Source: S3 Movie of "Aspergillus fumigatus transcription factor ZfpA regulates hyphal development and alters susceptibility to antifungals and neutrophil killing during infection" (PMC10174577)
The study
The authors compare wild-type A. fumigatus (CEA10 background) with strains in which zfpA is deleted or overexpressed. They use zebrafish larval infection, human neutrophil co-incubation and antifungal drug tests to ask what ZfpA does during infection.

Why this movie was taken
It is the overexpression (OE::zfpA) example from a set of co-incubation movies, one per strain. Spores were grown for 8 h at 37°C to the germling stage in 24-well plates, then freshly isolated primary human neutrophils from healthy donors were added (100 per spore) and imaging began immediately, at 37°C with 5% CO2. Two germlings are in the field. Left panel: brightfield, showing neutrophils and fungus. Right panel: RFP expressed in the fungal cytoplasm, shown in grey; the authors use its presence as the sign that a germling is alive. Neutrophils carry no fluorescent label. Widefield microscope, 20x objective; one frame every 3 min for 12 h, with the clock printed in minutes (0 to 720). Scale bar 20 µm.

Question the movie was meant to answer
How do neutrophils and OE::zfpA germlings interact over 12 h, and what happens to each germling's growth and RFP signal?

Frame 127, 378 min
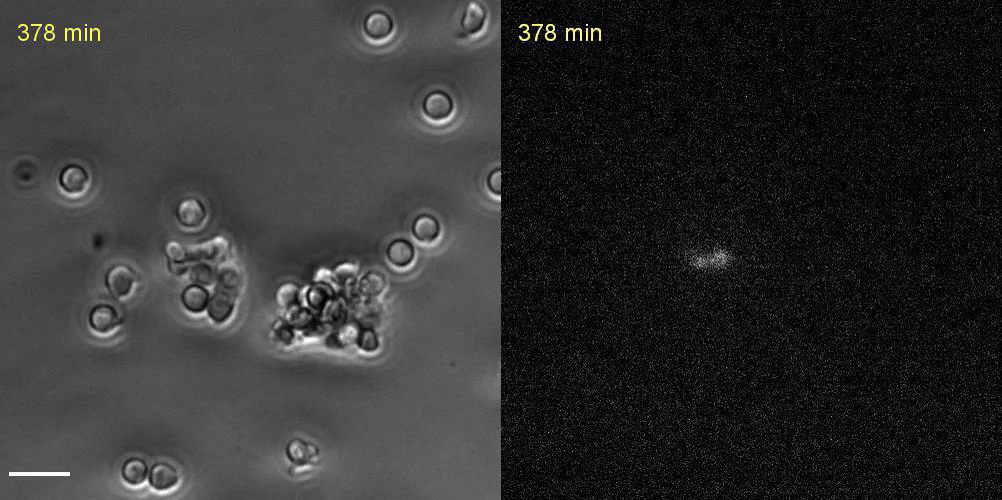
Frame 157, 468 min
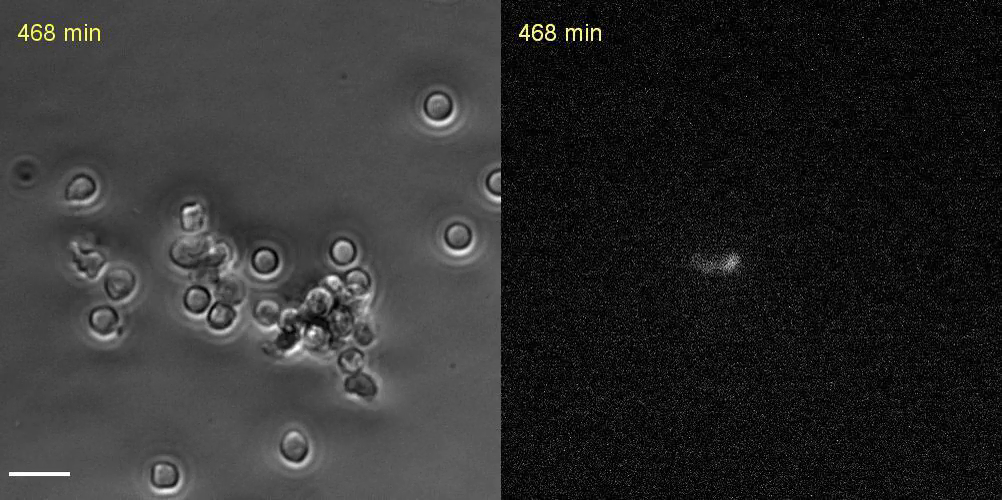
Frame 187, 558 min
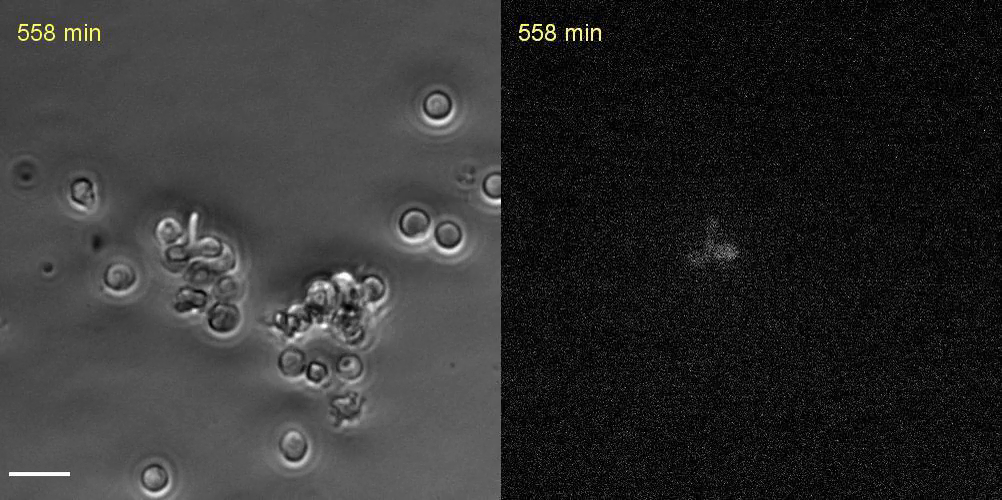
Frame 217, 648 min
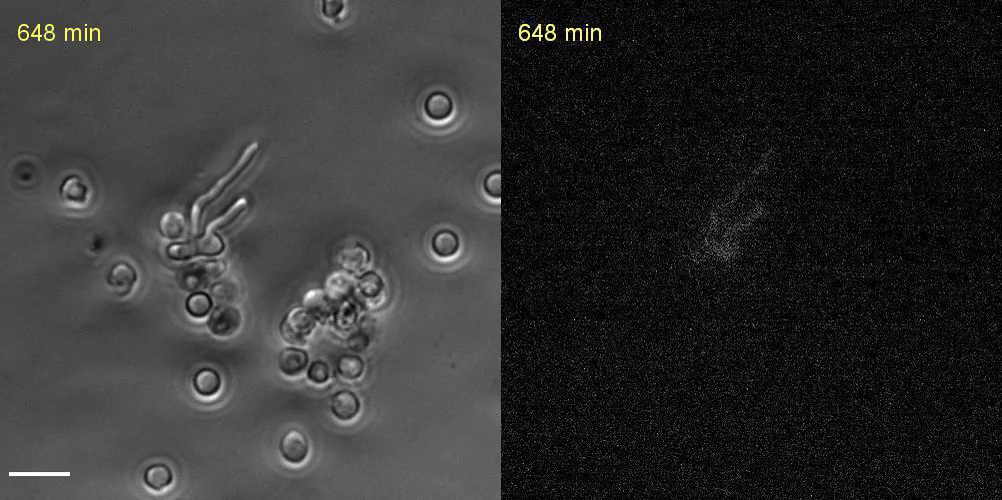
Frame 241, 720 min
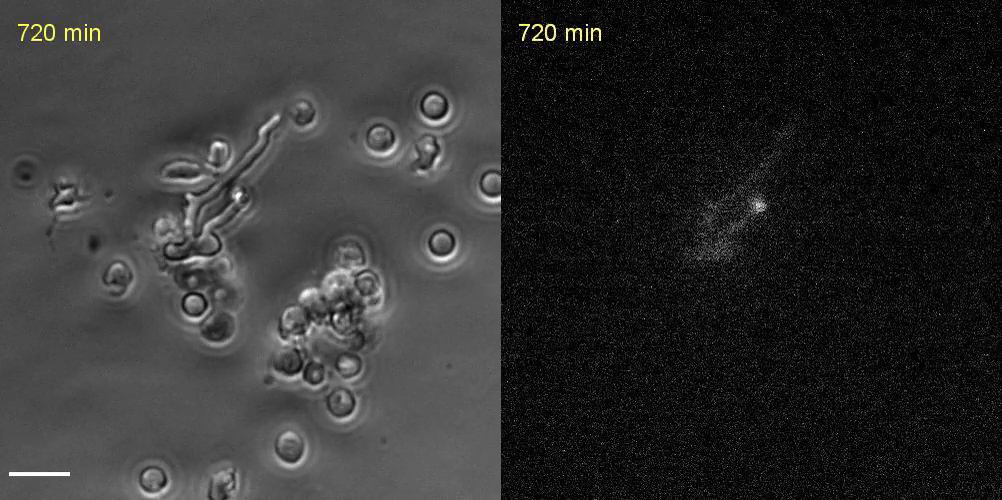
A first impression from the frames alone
The germling restarts growth after nearly 9 h of arrest, from new sites and not from its existing free end. Seen: the rod stays about 16-20 µm long with flat total RFP until about 530 min. It then becomes clear as a knobbed, dumbbell-like body. The first arm leaves its flank at 531-534 min and the second leaves the blunter, RFP-rich end at 600-603 min. The narrower knob at the opposite end stays rounded and does not extend through 720 min. Established: polarised hyphae can abandon a tip and set up a new one. Inference: the RFP-rich bulb is probably the old spore body and the silent knob the original germ-tube tip. Neutrophils may have permanently disabled that tip while leaving the cell able to build new ones. Survival would then depend on re-establishing polarity elsewhere, which a live/dead RFP score misses.

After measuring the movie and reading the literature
Stalled fungus regrows from its side after attack
One young mould cell surrounded by human white blood cells stayed alive without clearly lengthening for almost nine hours, then grew two new side filaments while both of its original ends stayed still for the three hours left in the movie.

What could not be tested comes first. There is no 12 h neutrophil-free, drug-free OE::zfpA control, no tip marker and no spore label. The one available repeat of 'the old tip stays off' went against it.

Seen, in one germling: its RFP body stays about 16 µm long from 66 to 528 min (slope +0.09 µm/h, SD 1.3 µm). Sub-windows drift by up to 0.7 µm/h as the rod re-tilts, so very slow creep is not excluded, and RFP falls about 4%/h late in the stall. A stub leaves the flank at 531-534 min and grows at about 18 µm/h; a second leaves the bulb's upper flank, not its end, at 600-603 min. In frames aligned on the body both old poles stay put to the end; a late jump in the automatic bulb edge is not seen in the kymograph. The knob keeps its RFP, and it is touched or covered by a neutrophil for most of the time.

The stall probably comes from neutrophils. In S4, a germling in the same assay grows about 12 µm in 48 min before its marked first contact, at both ends; that is one cell of unstated strain. Caspofungin-treated germlings without neutrophils also grow, though OE::zfpA starts slowly. The WT survivor in S1 stalls near 16-20 µm for about 4-5 h, then sprouts from its flank at 309-315 min. So stall followed by flank sprouting is 2 of 2 escapers. Silence of both old ends is 1 of 2: in S1 a rounded, old-looking end extends from about 345 min.

Which end is the old tip is inferred. Widths of 4.3 and 5.4 µm favour bulb = spore only weakly, and tumbling breaks the trace of identity. If the bulb is the spore, both arms come from ordinary places. Permanent damage is not shown: continued contact is a sufficient rival. The second bud also follows departure of a neutrophil on the opposite side, so local release is not established either.

The paper reports that this germling escapes and plots survival and escape, but not, in what I read, the delay or restart site. PMC5261818 already shows neutrophils stalling A. fumigatus tips and provoking new ones. Left over is a germling-stage case with a stall of hours. A modest next step is to score delay and restart site in the paper's 38-47 germlings per strain.

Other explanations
(1) Knob is silent because a neutrophil still sits on it, not because the tip is destroyed: about 50%; contact seen before and after, but the knob is only touched, not wrapped, at about 555-680 min and still does not grow.
(2) Ordinary sites, delayed: second germ tube from the spore plus a branch near it; about 60% as to sites, compatible with the best explanation. S7 and S5 use the same sites and S4 grows from both ends. Against: in those three the first tip keeps extending.
(3) Knob is the spore and bulb a swollen tip: about 30%. Widths are close, and end identity is lost when the rod tips end-on (RFP right-half share 0.45 to 0.60). This would refute 'silent germ-tube tip' as worded, though the bulb pole is silent too.
(4) Medium change (GMM to RPMI + serum) alone: about 5-10%; S4 grows for 48 min in the same assay before contact, but no 12 h control.
(5) Septal isolation of an injured tip: about 10%; no septum resolved, knob RFP persists.
(6) Artefact of drift, focus or bleaching: rejected for the arms and fixed ends; the slight RFP fall at 330-528 min could be bleaching.

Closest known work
Nearest, opened: PMC5261818. Human neutrophils contacting A. fumigatus hyphae slow the tip, cause loss of tip polarity and de novo tips, mostly 5-25 min after contact and within 20-30 µm; usually one branch escapes; 6 h at 4°C then rewarming also raises branching. Same: stall, new tips, escape. Different: growing hyphae in microchannels, prompt branching. Left as new: an 8 h germling with an hours-long stall under a cluster before flank sprouting (2 of 2 escapers), and both old poles silent (1 of 2).
PMC10174577, source, opened: counts escape, not site or delay.
PMC5508861, opened in part: separates killing from temporary growth restriction for conidia; no restart sites in passages read.
PMC13321839, opened by word search only, no match.
PMC7184738, abstract only: neutrophil swarming delays Candida cluster growth.
PMC5519613 and PMC7138781, abstracts only: growth of cut hyphal compartments, no neutrophils.

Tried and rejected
End identity from 0 min by RFP halves: lost at the end-on episode. First knob/bulb boxes were misplaced by the panel offset and redone. Septum search: unresolved. S1 as a repeat of the silent tip: failed. S5/S7 as clean controls: only partial, drug-treated. S4 as a restart test: too short, but useful as a before-contact growth control; its scale bar was read from the displayed frame, since the automatic bar detection failed.

